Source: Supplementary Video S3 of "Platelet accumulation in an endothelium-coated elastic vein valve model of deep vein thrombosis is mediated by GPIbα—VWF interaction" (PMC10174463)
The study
The authors build a microfluidic vein-on-a-chip with flexible valve leaflets (PEGDA hydrogel) in a PDMS channel, lined with human umbilical vein endothelial cells (HUVECs). They perfuse human blood through it and test what affects platelet deposition at the valve.

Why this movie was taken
It tests the platelet integrin GPIIb-IIIa (αIIbβ3), which binds fibrinogen and links platelets together. Resting human platelets, not given thrombin, were treated with the αIIbβ3 inhibitor eptifibatide (9 µM in the methods; one legend says 9 mM), labelled with Calcein Red-Orange, returned to whole blood and perfused through a "symmetrical" valve (both leaflets flexible, not equally). Bright signal is labelled platelets; the image is greyscale. The two leaflets project from opposite walls; the paper separates their luminal side from their sinus side (the pocket behind). Flow is pulsatile, 1 Hz, against constant backflow, at 37°C. Single panel; printed clock 00:00 to 04:54 min, 200 frames, about 1.5 s apart if evenly spaced. Scale bar 100 µm.

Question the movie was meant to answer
With αIIbβ3 blocked, do platelets deposit on the leaflets, and if so where, when and how much?

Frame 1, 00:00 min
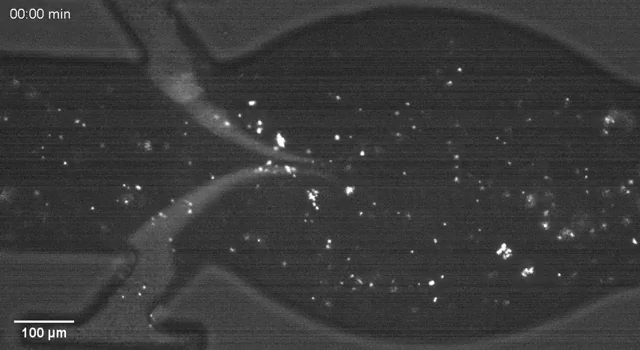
This chip models a venous valve: two flexible, HUVEC-lined hydrogel leaflets reach from opposite walls and point downstream into a widened chamber. Forward pulses should push them apart, and backflow should bring them together, with slower, recirculating blood in the sinus pockets behind them. Healthy endothelium normally keeps platelets off by releasing nitric oxide and prostacyclin. Where platelets do attach, GPIb-von Willebrand factor can tether them, while activated αIIbβ3 binds fibrinogen or von Willebrand factor, firming adhesion and bridging platelet to platelet. Eptifibatide occupies that integrin, so the movie asks whether deposition at the valve can proceed without it; some initial tethering could survive.

At time zero the leaflets lie close together with only a narrow gap between their tips, so the valve is nearly closed. Labelled platelets are mostly scattered singly through the lumen and chamber, but several small clusters lie behind the leaflets and downstream. These probably formed during labelling, or reflect incomplete or αIIbβ3-independent block escape; some may have settled on the floor. A few platelets already overlie the leaflets, chiefly the luminal side of the lower one near its tip. One frame cannot separate attached from passing platelets, so this is the baseline for judging accumulation.

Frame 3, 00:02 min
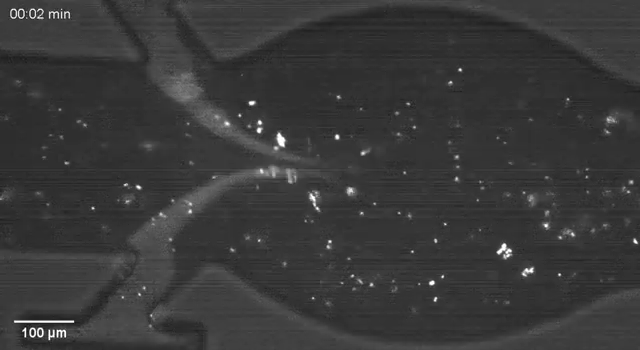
The valve appears to begin flexing. The platelets near the lower leaflet's tip, sharp a second ago, are now drawn out across the leaflet's length, while the gap between the leaflets widens slightly. These platelets probably ride on the leaflet as it swings during image capture, as expected if they are attached. Those at its base and on the upper leaflet stay sharp, so bending is concentrated near the lower tip, fitting unequal flexibility.

Nearby, a cluster in the lower sinus deforms slightly and a platelet just beyond the tips smears, suggesting that blood there is also being stirred. Some upstream platelets shift or disappear, but most elsewhere hold their positions.

That corrects my first description: much of the scattered signal is not free-flowing, but probably settled, adherent or in nearly still blood before perfusion took hold. No new deposition is evident, and the existing leaflet platelets predate this motion, so they cannot yet show whether αIIbβ3 block permits adhesion under flow.

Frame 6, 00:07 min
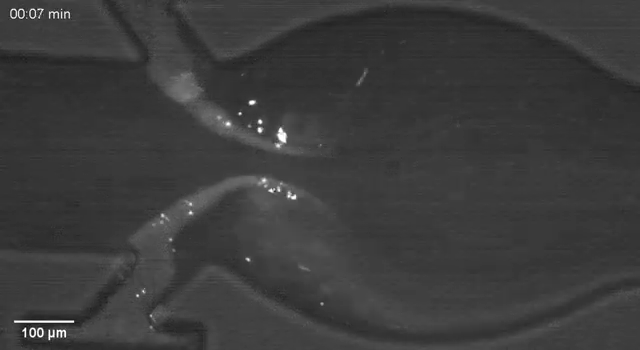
Forward flow has now pushed the valve open, and perfusion separates attached platelets from suspended ones. The lower leaflet's distal end bends toward its sinus while the upper leaflet shifts little, supporting unequal flexibility. By 00:04 nearly all scattered platelets, including the downstream clusters, have cleared. Most were therefore loose in nearly still blood, not firmly adherent. Platelets in the fast stream now probably pass too quickly to resolve, but short streaks and faint haze in the sinuses fit slower, recirculating blood.

The lower-tip platelets stay with the leaflet as it bends, now appearing along its sinus-facing edge, which questions my earlier luminal placement. The cluster behind the upper leaflet also holds its position, probably anchored to the leaflet or chamber floor. This retention may reflect GPIb-von Willebrand factor tethering, other receptors or residual αIIbβ3 function. One or two extra spots resolve at the lower tip by 00:07, but could be previously blurred platelets; sustained recruitment is not yet shown.

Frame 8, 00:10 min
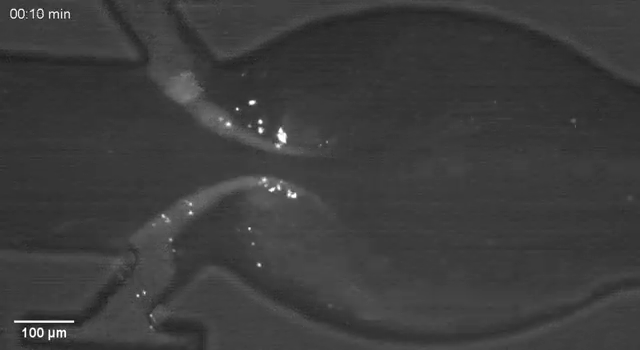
The valve now holds a steady open posture, and blood in its sinuses is slow enough for individual platelets to linger without obviously attaching. In the lower sinus, one platelet present at 00:07 and two that appear by 00:08 all creep the same way, downstream and toward the chamber wall, by about 10 µm between successive images. They resolve as dots because they are slow, not because they have stuck. Streaks farther out at 00:07 and 00:08 are gone by 00:10, so faster blood lies beyond this sheltered pocket. Long residence gives platelets more chance to meet the sinus surface, although blocked αIIbβ3 should make firm arrest less likely.

The established platelets on both leaflets hold their places without clear growth, so their attachment withstands this flow but is not recruiting neighbours. One faint new platelet appears beside an older one near the upper tip, a candidate arrival that must persist to count. The leaflets look almost identical in all three samples, so these images probably fall within one sustained opening. On the printed clock that opening would outlast a 1 Hz beat, so either the pulse is sampled sparsely or the clock overstates the spacing between images.

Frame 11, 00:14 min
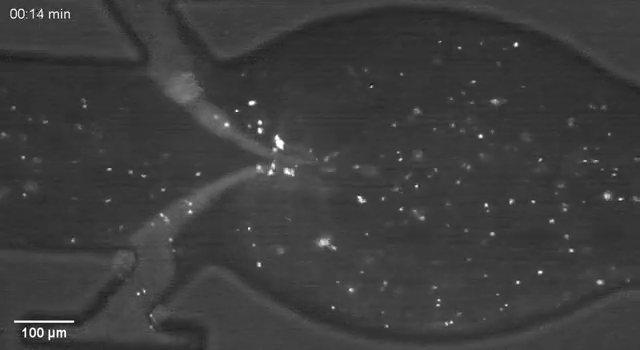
Forward flow has slackened and the valve has closed, probably by elastic recoil of the leaflets with help from backflow. The lower leaflet swings farthest, its tip platelets moving about 25 µm and ending almost against the upper leaflet, whose cluster moves less than 10 µm. Platelets fill the lumen and chamber as dots because blood has slowed enough to resolve them, not because they have deposited. Between 00:13 and 00:14 many drift upstream, including a loose cluster in the lower sinus that moves over 20 µm between the two images, consistent with backflow through an incompletely sealed valve. On the printed clock the valve cycles far more slowly than the stated 1 Hz. The paper's other movies show the same number of frames per cycle at very different printed spacings, so these frames are probably about 0.1 s apart and the backflow nearer 200 µm/s.

The lower-tip platelets and upper cluster survive this reversal without clear growth. The three lower-sinus platelets I described as creeping now shift only a micrometre or few, so some may be attached or in nearly stagnant blood. Faint spots persist at the upper tip, but I cannot confirm they include the 00:10 candidate. The drifting clusters probably predate perfusion or reflect incomplete αIIbβ3 block.

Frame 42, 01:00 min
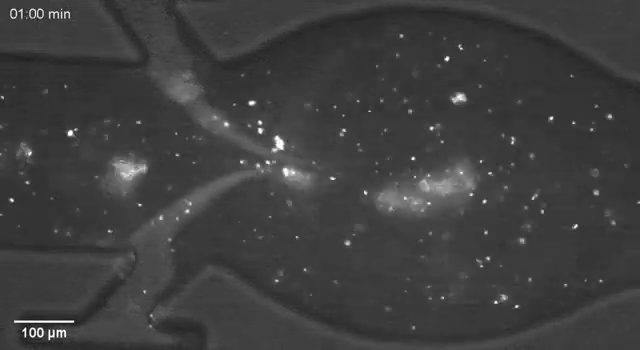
With αIIbβ3 blocked, single platelets have not built up on the leaflets, but large preformed aggregates now reach the valve in the blood. The upper cluster and lower-tip platelets survive at least one more opening, around 00:50–00:53, with no growth. As flow slackens, a broad smear passes near the midline, then resolves by 00:56 into large, loose clumps upstream and in the chamber. These drift upstream, the chamber clump by roughly 15 µm between images, so they are suspended rather than deposited. They probably formed during handling or upstream, through GPIb-von Willebrand factor agglutination or incomplete αIIbβ3 block.

A similar diffuse patch stays at the lower tip while neighbouring clumps drift, so it may be a captured fragment; it must withstand reopening to count as deposition. A platelet just beyond the tips, first seen at 00:53, barely moves through closure and is probably tethered. The lower-sinus platelets I suspected of attaching are no longer recognisable in place, suggesting slow blood rather than adhesion.

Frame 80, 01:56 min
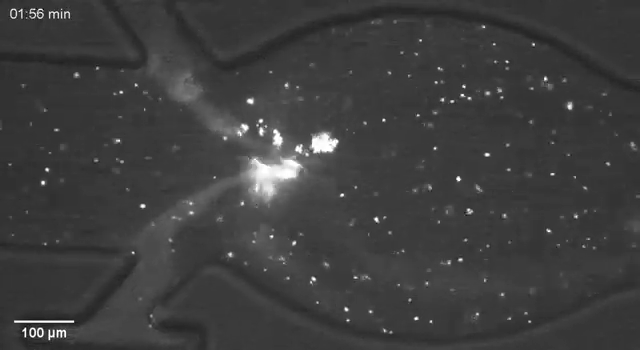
Platelet deposits are now substantial despite αIIbβ3 block and concentrated on the distal leaflets, but their formation was not recorded. The patch held at the lower tip smears and is gone when the valve reopens at 01:04–01:05, so it was not deposition; until 01:14 the tip carries only its original platelets. Between 01:14 and 01:15 every free platelet in the field, including slow ones in the sinus, is replaced at once while the walls stay put. The recording therefore jumps an unknown time.

After the jump the lower leaflet already bears a mass roughly 90 µm long that spreads toward its sinus, a compact aggregate about 45 µm across sits beyond the upper tip, and the upper clusters are thicker. Through three openings the lower mass keeps a bright area near 2,000–2,200 µm², so neither deposit grows visibly. Both are anchored: the lower mass rides its leaflet, and the upper aggregate swings 13–15 µm away from the midline with each opening, whereas a suspended clump drifts upstream at 01:42.

Capture of clumps and platelet-by-platelet growth are both possible during the gap. Such cohesion implies incomplete inhibition or bridging through GPIb and von Willebrand factor. The valve still opens.

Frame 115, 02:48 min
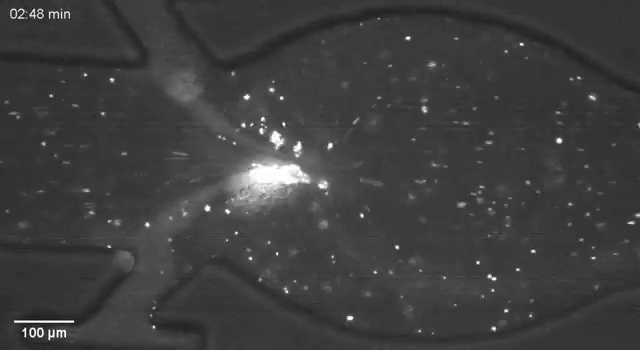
Deposition stalls for as long as this stretch can be followed. Over the openings up to 02:35–02:39 the lower mass keeps a bright area near 1,900–2,100 µm², and the upper aggregate stays near 1,200–1,300 µm² while swinging with its leaflet. The last swing is slightly larger, about 17 µm, but the aggregate returns to its closed position and is still attached at 02:44. Blocking αIIbβ3 therefore does not prevent a deposit from resisting repeated opening.

At 02:45 the recording jumps again: all free platelets change at once. Afterwards the compact aggregate is absent, one small spot lies near the upper tip, and the lower mass is denser, with a broad sinus-side layer and a short downstream string of platelets. These differences accumulated over an unrecorded time. The upper aggregate may have embolised, broken up or merged with the lower mass, and the lower mass may have grown by single platelets or by capturing clumps; the movie cannot say which, or how fast.

All parts of the enlarged deposit persist to 02:48. Streaks converging on the gap then show blood starting to pass between tips narrowed by the deposit.

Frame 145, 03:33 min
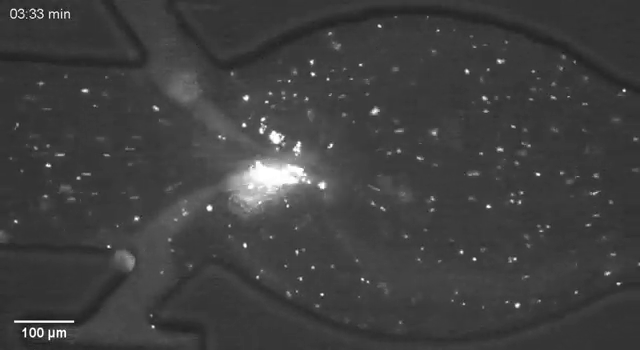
With αIIbβ3 blocked, the lower leaflet's deposit grows little but remains cohesive: its bright area rises by about a fifth between the openings at 02:51–02:56 and 03:21–03:25, mostly as the sinus-side lump brightens. Opening at 03:21–03:25 shows that it has two linked parts, a ragged strip of aggregates along the tip and a compact lump roughly 60–70 µm across on the sinus side. They separate slightly as the leaflet bends and crowd together on closure. The sinus lump dims as the valve settles shut, probably through reorientation or focus rather than platelet loss. GPIb–von Willebrand factor bridges or residual αIIbβ3 function could hold it together.

The upper clusters and the single spot near the upper tip also persist. With the valve open, that spot lies by the upper leaflet's extreme tip, so it is probably attached there.

The narrowed valve still passes a central jet, with curved flow feeding the upper sinus. Clumps in the chamber and one upstream at 03:18 wash away on opening; those in the chamber were already past the valve, so only the upstream one could have been caught, and no capture is evident. After closure, platelets drift upstream; by 03:33 they reverse downstream, suggesting renewed forward flow.

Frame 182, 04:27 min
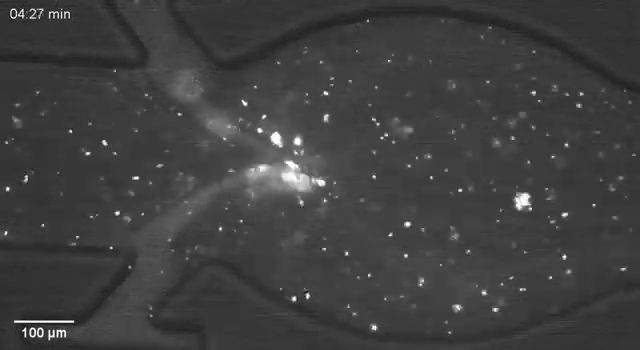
With αIIbβ3 blocked, the lower leaflet has lost most of its platelet deposit, but the loss itself was not recorded. The thick mass is still present through the openings at 03:36–03:41 and 03:50–03:55 and until 03:59. At 04:01 all free platelets change at once, showing another jump in the recording, and the bright area on the open leaflet is then about 1,400 µm² instead of about 4,700. Fragments may have embolised or the mass may have dispersed during that gap; the still-sharp upper clusters argue against a focus shift.

What remains is two thin strips, a short downstream string and some sinus-side haze. On the open leaflet their main spots lie where matching parts of the earlier strip lay, so an attached core probably outlasted the bulk, fitting adhesion through GPIb–von Willebrand factor with weaker platelet–platelet bridging. This remnant is unchanged through the openings at 04:07–04:11 and 04:21–04:26. A loose clump drifts upstream in the chamber, reverses at 04:20 and washes away at opening.

In the lower sinus one platelet spot near the wall stays fixed through both openings while neighbours creep downstream. A diffuse patch midway along the upper leaflet shows with each opening and fades with closure, so leaflet angle or focus affects it. The upper clusters hold.

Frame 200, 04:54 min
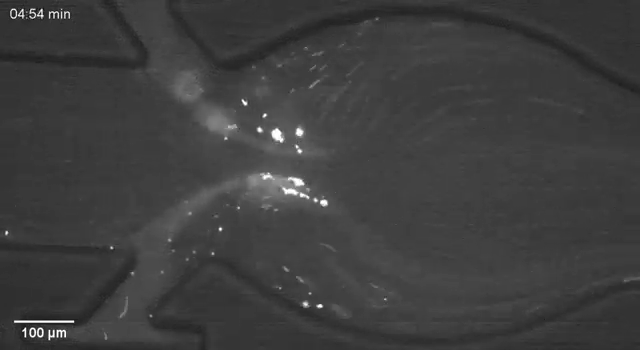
With αIIbβ3 blocked, the valve ends with sparse distal deposits, and part of the remaining platelet layer is lost while recording continues. At 04:27 the closing lower leaflet carries no more platelet signal than in the opening just before. During the opening at 04:36–04:41 the hazy sinus-side layer beneath the strips fades, mostly between 04:36 and 04:38, and by 04:51–04:54 the bright area has fallen from about 1,400 to 700 µm². The strips and downstream string stay sharp and in place, so this is probably shedding of a loosely held layer from a firmer core, although no fragment is seen leaving. Another large clump drifts upstream from the chamber outlet at 04:45–04:47, then washes out without sticking.

A small platelet spot beyond the upper tip holds from 04:36 through closure but is gone by 04:51, consistent with a transient tether, while the older upper clusters endure. The diffuse upper-leaflet patch again fades on closure and returns on opening, so it is weak evidence for attachment. One spot near the lower sinus wall still has not moved.

Overall, deposition favoured the distal leaflets, especially the mobile lower one, and was largest in the stretch shown from 02:45 to 03:59. GPIb–von Willebrand factor could support the remaining adhesion, with αIIbβ3 normally stabilising cohesion, but this movie alone cannot quantify inhibition.

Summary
Forward flow pushes two flexible, HUVEC-lined leaflets apart, and elastic recoil plus backflow closes them; the sinuses hold slower blood. The movie is four separate stretches joined end to end, at 01:14–01:15, 02:44–02:45 and 03:59–04:01, where every free platelet changes at once. Each valve cycle takes ten frames. The paper's other movies also cycle in ten frames although their clocks run at 0.5–1.4 s per frame, so each cycle is probably one 1 Hz beat and each stretch a few seconds of real time. The printed clock then gives order, not duration.

In the first stretch most platelets are loose, small groups stay attached near both leaflets, and nothing accumulates; a patch at the lower tip at 01:00 washes off at the next opening. In the second, a mass of about 2,000 µm² is already on the lower leaflet and a 45 µm aggregate rides the upper tip. In the third, the aggregate is absent and the lower mass is about 5,000 µm². In the fourth, thin strips, a short string and the upper clusters remain; the lower deposit falls from about 1,400 to 700 µm² as it sheds a hazy layer.

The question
Yes, platelets deposit despite αIIbβ3 block, mostly as patches on the distal leaflets. The mobile lower leaflet collects most, on its edge and sinus side; the upper keeps smaller clusters behind it, and the luminal surfaces stay sparse. Deposition is slight at first, largest in the third stretch and small again at the end, though above the start.

The movie answers where fairly clearly, when only as an order of stages, and how much partly. Arrival and the largest losses fall in unrecorded gaps, so clump capture cannot be separated from single-platelet growth. Saturated, out-of-focus signal prevents platelet counting. The untreated movie (Video S1) shows deposits lining the facing sides of both leaflets, but focus and brightness differ and each condition is one valve, so the reduction by eptifibatide cannot be measured. Integrin occupancy is not reported.

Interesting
1. Deposits barely change over four to six beats, yet differ greatly between stretches. Building and losing them is therefore slow compared with a beat, or happens in rare events; only the last stretch catches a loss. I am confident of the breaks, less of the real frame spacing. Continuous recording with true times would test it.

2. The upper aggregate swings 13–17 µm with its leaflet through six cycles at a steady 1,200–1,300 µm². In an earlier flexible-valve chip, pulsed whole blood built a tip aggregate of about 1,200 µm² that later detached (PMC7497694). Large tip deposits may thus be fragile even with αIIbβ3 working, so instability here need not come from eptifibatide. Matched movies with and without it would test this.

3. GPIb–von Willebrand factor is the likeliest remaining adhesion. On stimulated HUVECs, blocking the von Willebrand factor A1 domain abolished platelet strings, whereas blocking αIIbβ3 left strings that tangled less (PMC11797557). In the paper's OS-1 movie (Video S6; OS-1 is known as a GPIbα blocker), the leaflets stay almost bare, though that recording is dimmer. Matched exposures and repeated valves would firm this up.

